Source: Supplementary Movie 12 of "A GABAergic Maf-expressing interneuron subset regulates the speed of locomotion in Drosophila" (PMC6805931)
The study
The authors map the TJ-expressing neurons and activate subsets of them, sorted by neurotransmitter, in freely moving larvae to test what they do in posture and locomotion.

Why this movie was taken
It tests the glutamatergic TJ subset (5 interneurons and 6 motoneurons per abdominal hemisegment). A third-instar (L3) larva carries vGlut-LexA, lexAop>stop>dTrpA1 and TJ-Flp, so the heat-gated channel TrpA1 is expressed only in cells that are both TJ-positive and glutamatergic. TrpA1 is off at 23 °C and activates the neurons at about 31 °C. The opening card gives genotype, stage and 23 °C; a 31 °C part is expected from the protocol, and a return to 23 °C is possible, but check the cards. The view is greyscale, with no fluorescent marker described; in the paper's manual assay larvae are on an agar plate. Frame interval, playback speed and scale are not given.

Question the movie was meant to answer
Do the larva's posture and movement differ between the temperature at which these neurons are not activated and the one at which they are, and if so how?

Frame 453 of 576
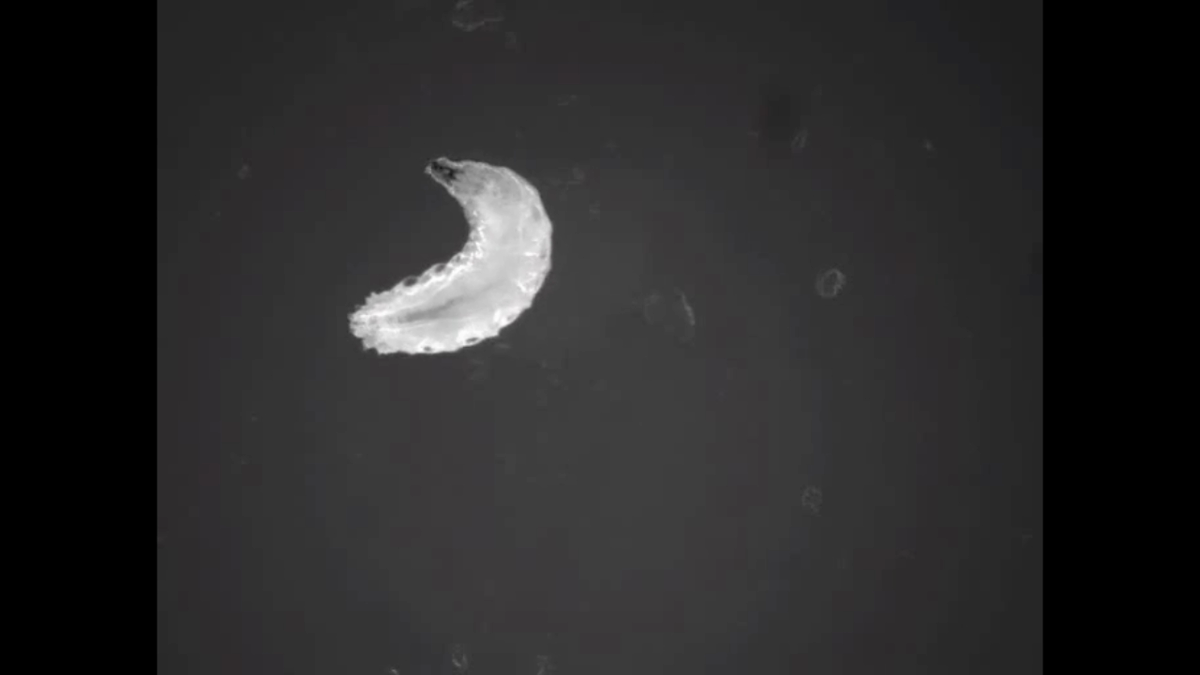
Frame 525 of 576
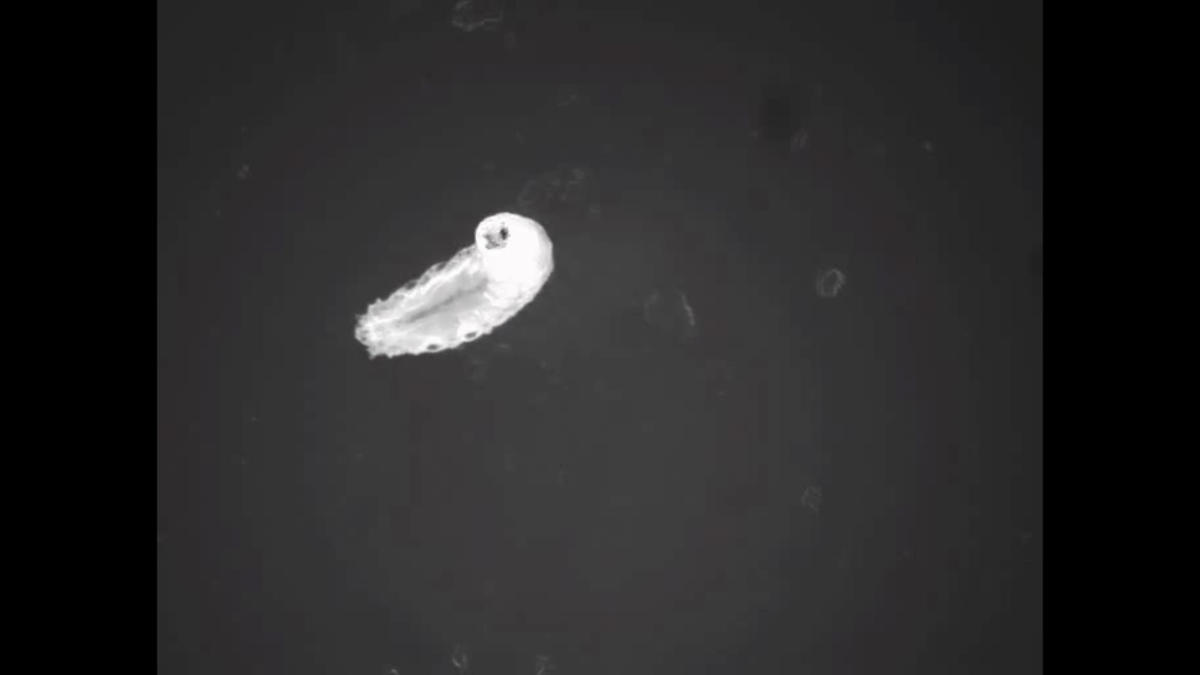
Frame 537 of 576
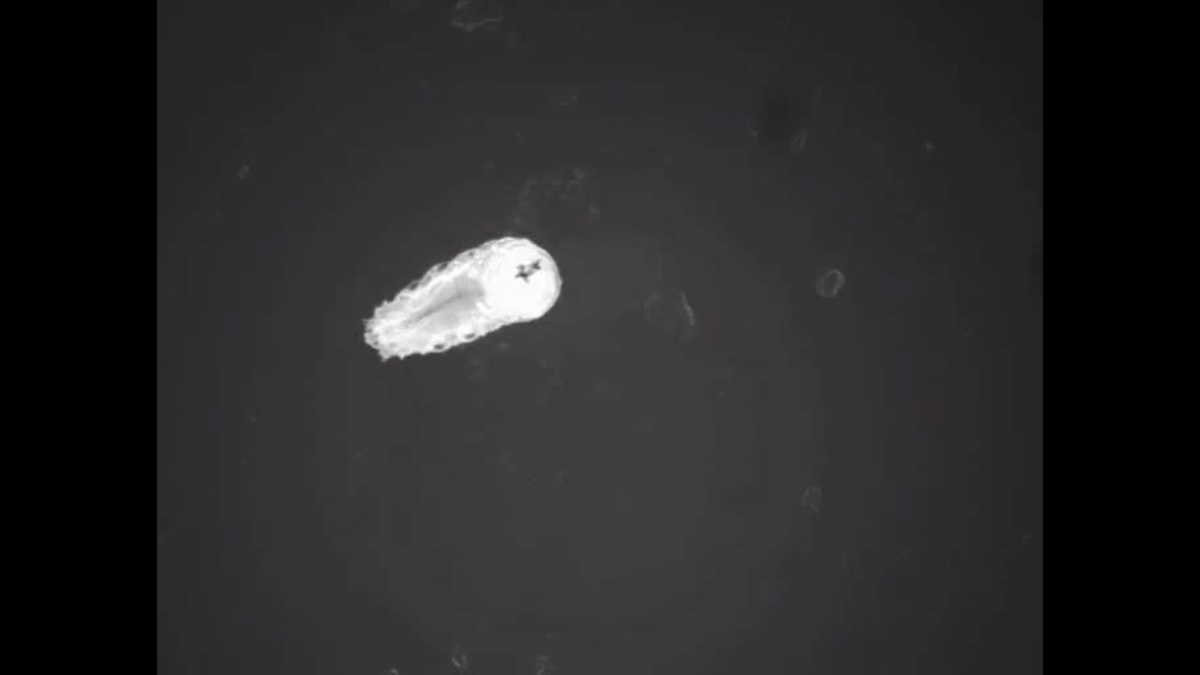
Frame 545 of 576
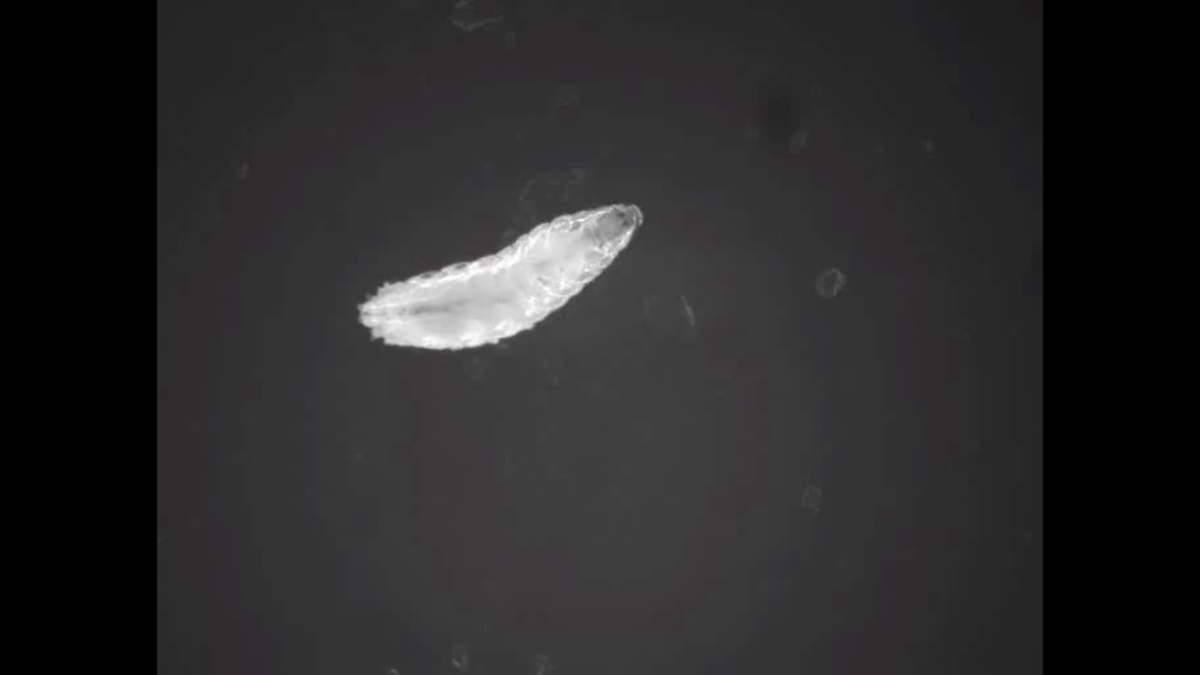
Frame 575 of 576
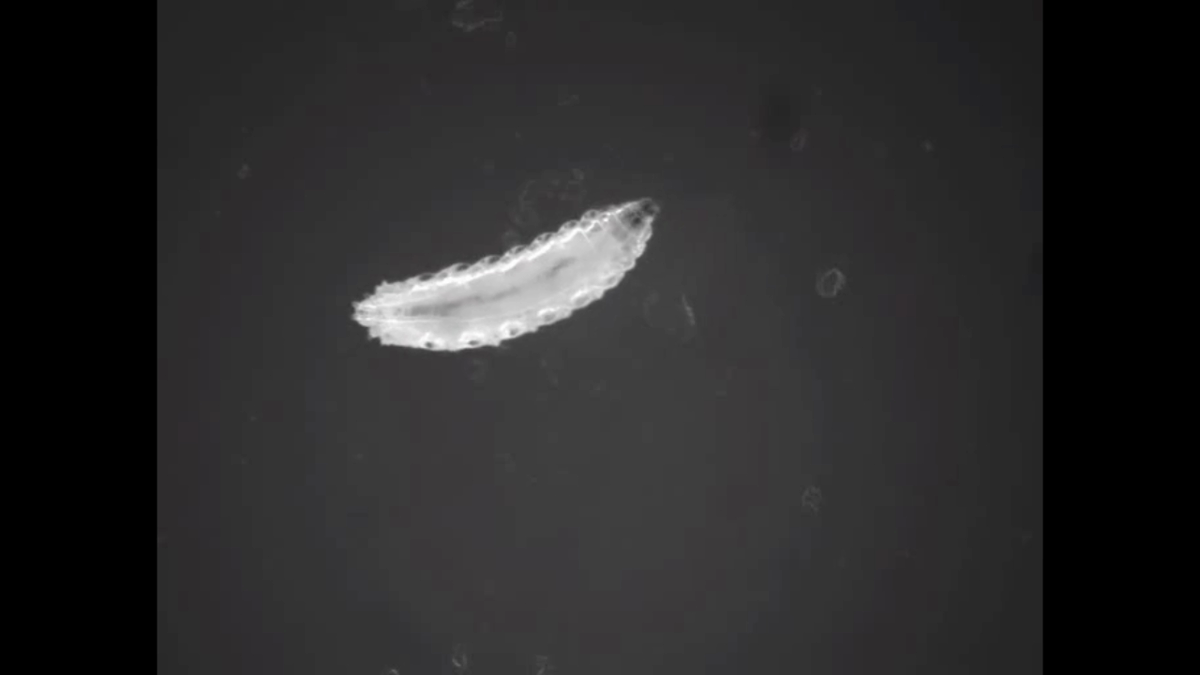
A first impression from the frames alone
The stalled, uncurled larva is neither clearly slack nor tonically shortened: propulsion is missing at a near-baseline body length. Seen: the front uncurls between 537 and 542. From 545 to 575 the body lies in a shallow arc with evenly spaced bulges on both flanks, the tail gains no ground and no band of crowded folds travels. Rough chord lengths on the sheets fall toward the short end of the range covered during 23 °C strides, assuming equal magnification. The known alternatives predict different lengths: broad premotor inhibition should leave the body slack and long, and strong motoneuron drive should shorten it. Inference: the missing step may be initiation or segment-to-segment propagation, or inhibition and excitation may roughly balance, so posture and propulsion could be separate effects of this mixed population. The straight period is short, so an ordinary pause remains possible.

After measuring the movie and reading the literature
One stalled fly larva kept its crawling length
When heat switched on a mixed set of glutamate-releasing nerve cells, the one larva in this film stopped crawling and, for the one to two stride-times it lay uncurled, was as long as it averaged while crawling, but two other larvae of this type were usually shorter when they stalled.

First, what was not or could not be tested. No recording here separates the interneurons from the motoneurons, shows muscle or motoneuron activity, or gives a calibrated scale, and individual segment lengths could not be measured. The generality test came out against the claim: in Movie 13, same genotype and temperature, 10 of 12 low-displacement windows are shorter than crawling, and only 2 of 12, both from one of two larvae, are at full length. Head curls and retractions foreshorten those outlines, so they do not prove body-wall contraction either.

What is seen: in 1 of 1 larva in the main movie, after the lifted front end uncurls, the tail moves -2 px in 25 frames, whereas at 23 °C it advances 516 px in 136 frames and never rests longer than 8 frames. Tail and middle widths hardly vary, and only the head pulses. The interval lasts about 1.4-1.9 control strides, at the end of 222 frames without a tail step.

The length claim needs correcting. The first reader placed it toward the short end of the stride range. Midline arc is 342 ± 4.5 px against 341 ± 12.9 px crawling, a match within 0-3% over four thresholds; the reader used chords, and frames 538-549 are still uncurling. Against an exact match, area and width are about 5% larger and the scale-free length ratio is 2.3% lower, within the crawling range. The measurement does find shortening where it is visible: 19% in the spastic larva of Movie 3, though an L1.

So propulsion was missing without general shortening in this one event. Why is untested. Average length does not show that inhibition and excitation balance, since a partly relaxed larva could have the same length, and failed initiation and failed propagation look alike. An ordinary pause is not fully excluded for the straight interval.

The paper already reports complete paralysis, absent waves and thoracic lifting for this genotype, and its Fig. 5h shows an uncurled, gently arched, nearly immobile larva over 4 s. It describes shortening only for whole-TJ activation. An earlier screen separates immobile, rigidly shortened and dorsally contracted larvae, and activating other glutamatergic premotor interneurons stops waves and relaxes the body. What is left as new is one length measurement of a reported stall. A decisive test would activate the interneurons alone in calibrated animals; the review file shows the authors lacked a clean driver for all TJ motoneurons.

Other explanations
(1) Ordinary pause. For: only 25 straight frames, head still pulsing. Against: follows about 185 frames without a tail step; crawling larvae rest 7-12 frames at most. 0.15 for the straight interval alone.
(2) Premotor glutamatergic inhibition with a partly slack body. For: some TJ glutamatergic cells are Per+; activating GVLI glutamatergic interneurons stops waves and the entire body relaxes; area and width +5%. Against clear slackening: arc not above the stride mean, though relaxed length need not exceed that mean. 0.35 as a contributing mechanism; untested.
(3) Motoneuron-driven contraction. For: dorsal U motoneurons are in the set, the front end lifts, and most stalled windows in Movie 13 are short. Against for this straight interval: no arc shortening where a spastic L1 loses 19%. General contraction here 0.07; local dorsal contraction during the curl 0.65, inferred from posture.
(4) Different magnification or a different animal hides a length change. Against: fixed smudge, which does not exclude zoom; one same-recording full-length stall, from another rig. Not excluded. 0.2.

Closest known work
Nearest: PMC6805931 (opened): same genotype, paralysis, lifting and, in Fig. 5h, the straight stalled posture. Left as new: only a length measurement of one such stall.
PMC4938655 (opened at passages): TrpA1 screen with 'immobile' (infrequent waves, some segments lacking tone, elongated), 'rigid paralysis' (shortened) and 'dorsal contraction' (thorax and tail lifted; some larvae keep crawling and periodically get stuck; aCC and RP2 suffice). Same: length/tone as a criterion, and the lift. Differs: other driver lines; no intermediate length in the passages read.
PMC4559423 (opened at passages): activating GVLI glutamatergic premotor interneurons stops waves and the whole body relaxes. Same: loss of propulsion. Differs: other cells, no motoneurons, relaxed body.
PMC8134441 (abstract only): cholinergic Canon neurons induce body-wall relaxation.

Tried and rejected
Rejected: that the stalled body is at the short end of the stride range. Dropped from my first version: using Movie 13 as clean support; counted by window it mostly goes the other way (10 of 12 shorter). Frames 71-117 and after 254 excluded because the larva is cut by, or near, the image edge. Bulge spacing as a segment-length proxy failed (peaks merge while crawling, IQR 18.8-33 px), so segment lengths are untested. Movie 6 cannot be an L3 length control (small, low-contrast L1). Absolute time not used; frame rate and playback are unstated.

